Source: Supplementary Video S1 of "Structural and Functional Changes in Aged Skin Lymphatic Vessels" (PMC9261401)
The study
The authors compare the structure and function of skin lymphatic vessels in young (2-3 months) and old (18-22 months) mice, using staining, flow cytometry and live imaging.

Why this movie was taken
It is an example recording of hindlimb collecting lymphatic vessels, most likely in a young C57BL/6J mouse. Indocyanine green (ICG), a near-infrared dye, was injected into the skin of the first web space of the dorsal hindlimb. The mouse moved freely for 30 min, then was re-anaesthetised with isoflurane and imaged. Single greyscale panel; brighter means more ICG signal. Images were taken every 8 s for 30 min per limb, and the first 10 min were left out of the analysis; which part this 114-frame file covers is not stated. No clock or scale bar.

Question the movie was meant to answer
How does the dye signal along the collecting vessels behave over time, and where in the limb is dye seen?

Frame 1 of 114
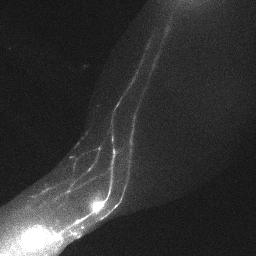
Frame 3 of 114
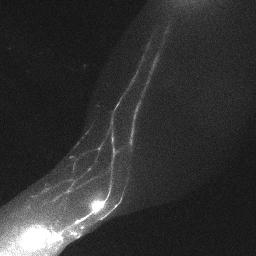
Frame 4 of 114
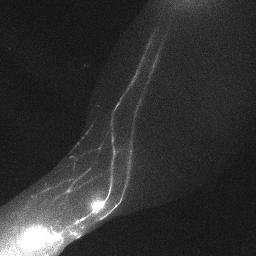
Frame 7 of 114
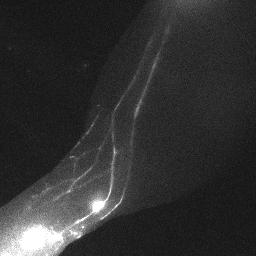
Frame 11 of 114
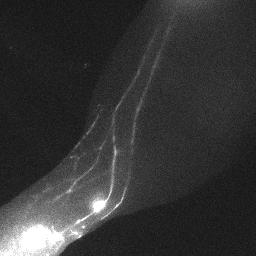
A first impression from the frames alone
Dye at the outer branch's ends condenses from hooks into persistent bright points. Seen: the lower end is a dim curved hook with a stem at frames 1-20, becomes a compact bright point by about frames 23-26, and stays bright after the branch has cleared. The upper end shows a small hook at about frames 13-46 and is reduced to a point later. Inference: dye is retained or concentrated at two discrete sites, for example at valve sinuses, in bends running along the viewing axis, in small leaks, or in cells that took up dye. Simple pooling in an open vessel would be expected to wash out with the branch.

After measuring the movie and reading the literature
Two tiny dye spots brighten as vessel clears
In one mouse leg, two of 77 bright sites beside small lymph vessels slowly gained fluorescent dye and held it while the nearby outer vessel filled and then faded, so dye seems to be held there, but the movie cannot show in what or where it came from.

What could not be tested comes first: the movie has no cell or valve marker, no second tracer, and ends while both spots are still bright. It therefore cannot say what holds the dye, or whether it later washes out. The one mechanistic test possible here, whether the outer branch supplies the dye, did not favour the branch over a constant supply.

What is seen is a clear exception to the normal behaviour of dye in this limb. Lymph vessels fill and pass dye on, and of 77 bright sites measured automatically, 65 held level or dimmed. Exactly two more than doubled: the two spots the first reader picked. The upper spot rises from 252 to 983 units; the lower falls from 744 to 604, then climbs to at least 2198, an underestimate because it clips the display. The outer branch peaks at frame 33 and falls to a quarter of its peak. Neither spot falls in the last 34 frames. Identical apertures on the branch rise and fall, and those on bare skin and off-limb specks stay flat, so drift, gain and noise do not explain it.

The shape story is only partly right. The upper site is a point from the first frame, before dye reaches the branch's top; the hook is the branch tip joining it later. The lower site does change from hook to compact spot, but lies on a separate arch-shaped network, and it dims first. These are two sites on small side lymphatics, not shown to be the two ends of one branch.

Retention to the end of the movie is supported; its cause is inferred. A poorly drained pocket, blind-ended lymphatic, valve sinus or small leak is most likely as a group. The upper spot does not spread, which speaks against a diffusing leak. Uptake by cells or endothelium is a real rival, since both are cited for ICG, and a stagnant vessel seen end-on is not excluded. The spots rise together although on different vessels, which I cannot explain.

In the aged movie 12 of 62 sites more than doubled, amid saturated pooling, so it neither repeats the finding cleanly nor serves as a negative. The paper treats pooling as an area that is larger in aged limbs, and its young panel appears to show this limb before the spots brightened. It does not report them. ICG retention is known from rat tail; ten keyword searches found no account of such spots, which is weak evidence of absence. This is one limb: a modest new instance of known dye retention.

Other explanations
(a) Uptake or binding by cells or lymphatic endothelium (about 25%). For: slow saturating rise, fixed compact sites; ICG cell uptake and endothelial binding are cited in PMC3744037. Against: the lower site starts as a hooked vessel-like segment; no cell marker. (b) Vessel segment seen end-on (about 15%). For: compact, at bends. Against: with through-flow it should fall with its feeding vessel; it survives only if stagnant or fed from an unseen source, which is not excluded. (c) Un-quenching of concentrated dye (about 3%): ICG is brightest near 8-30 ug/ml (PMC10495419); not tested, judged unlikely for the dim early upper point. (d) Artefact (about 2%): limb motion of up to about 2 px was removed, global mean 47-50, no repeated frames, off-limb specks 310-354 and bare skin -11 to 48 stay flat. Clipping affects only the lower spot and would hide growth.

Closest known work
Nearest opened: PMC9261401 (source), same experiment, dye pooling and backflow in aged limbs as area. PMC3744037 (opened): ICG retained in rat tail tissue for 2 weeks, chiefly at the injection site, small signal in collectors for 1-2 days; cites endothelial binding and cell uptake. What is left as new: only the time course of two pinpoint sites away from the injection site in a young limb. Also opened, passages only: PMC4726274 (hindlimb ICG movies in obesity, pulsation), PMC5935665 (mouse hindlimb collectors; superficial-deep connection in the inguinal region), PMC13017491 (healthy human legs: no backflow or stasis, discontinuous vessels in 2 limbs), PMC10495419 (ICG quenching). Not opened: PMC4785392 (mouse collecting vessel contraction and valve function by NIR).

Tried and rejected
Branch as the dye source: no better than constant supply. Coupling to pumping: none found, but 8 s sampling makes this a weak negative. Apparent 2 px relative shift of the upper spot: shrank to about 1 px after local registration. Lower-spot Gaussian fit in frames 6-10 failed to settle and is ignored. A first growth map was blurred by limb motion and masked the lower spot; replaced by the 77-site count. The aged-movie count in a check is unregistered (motion up to 1.6 px). A check failed and was rerun as a check.

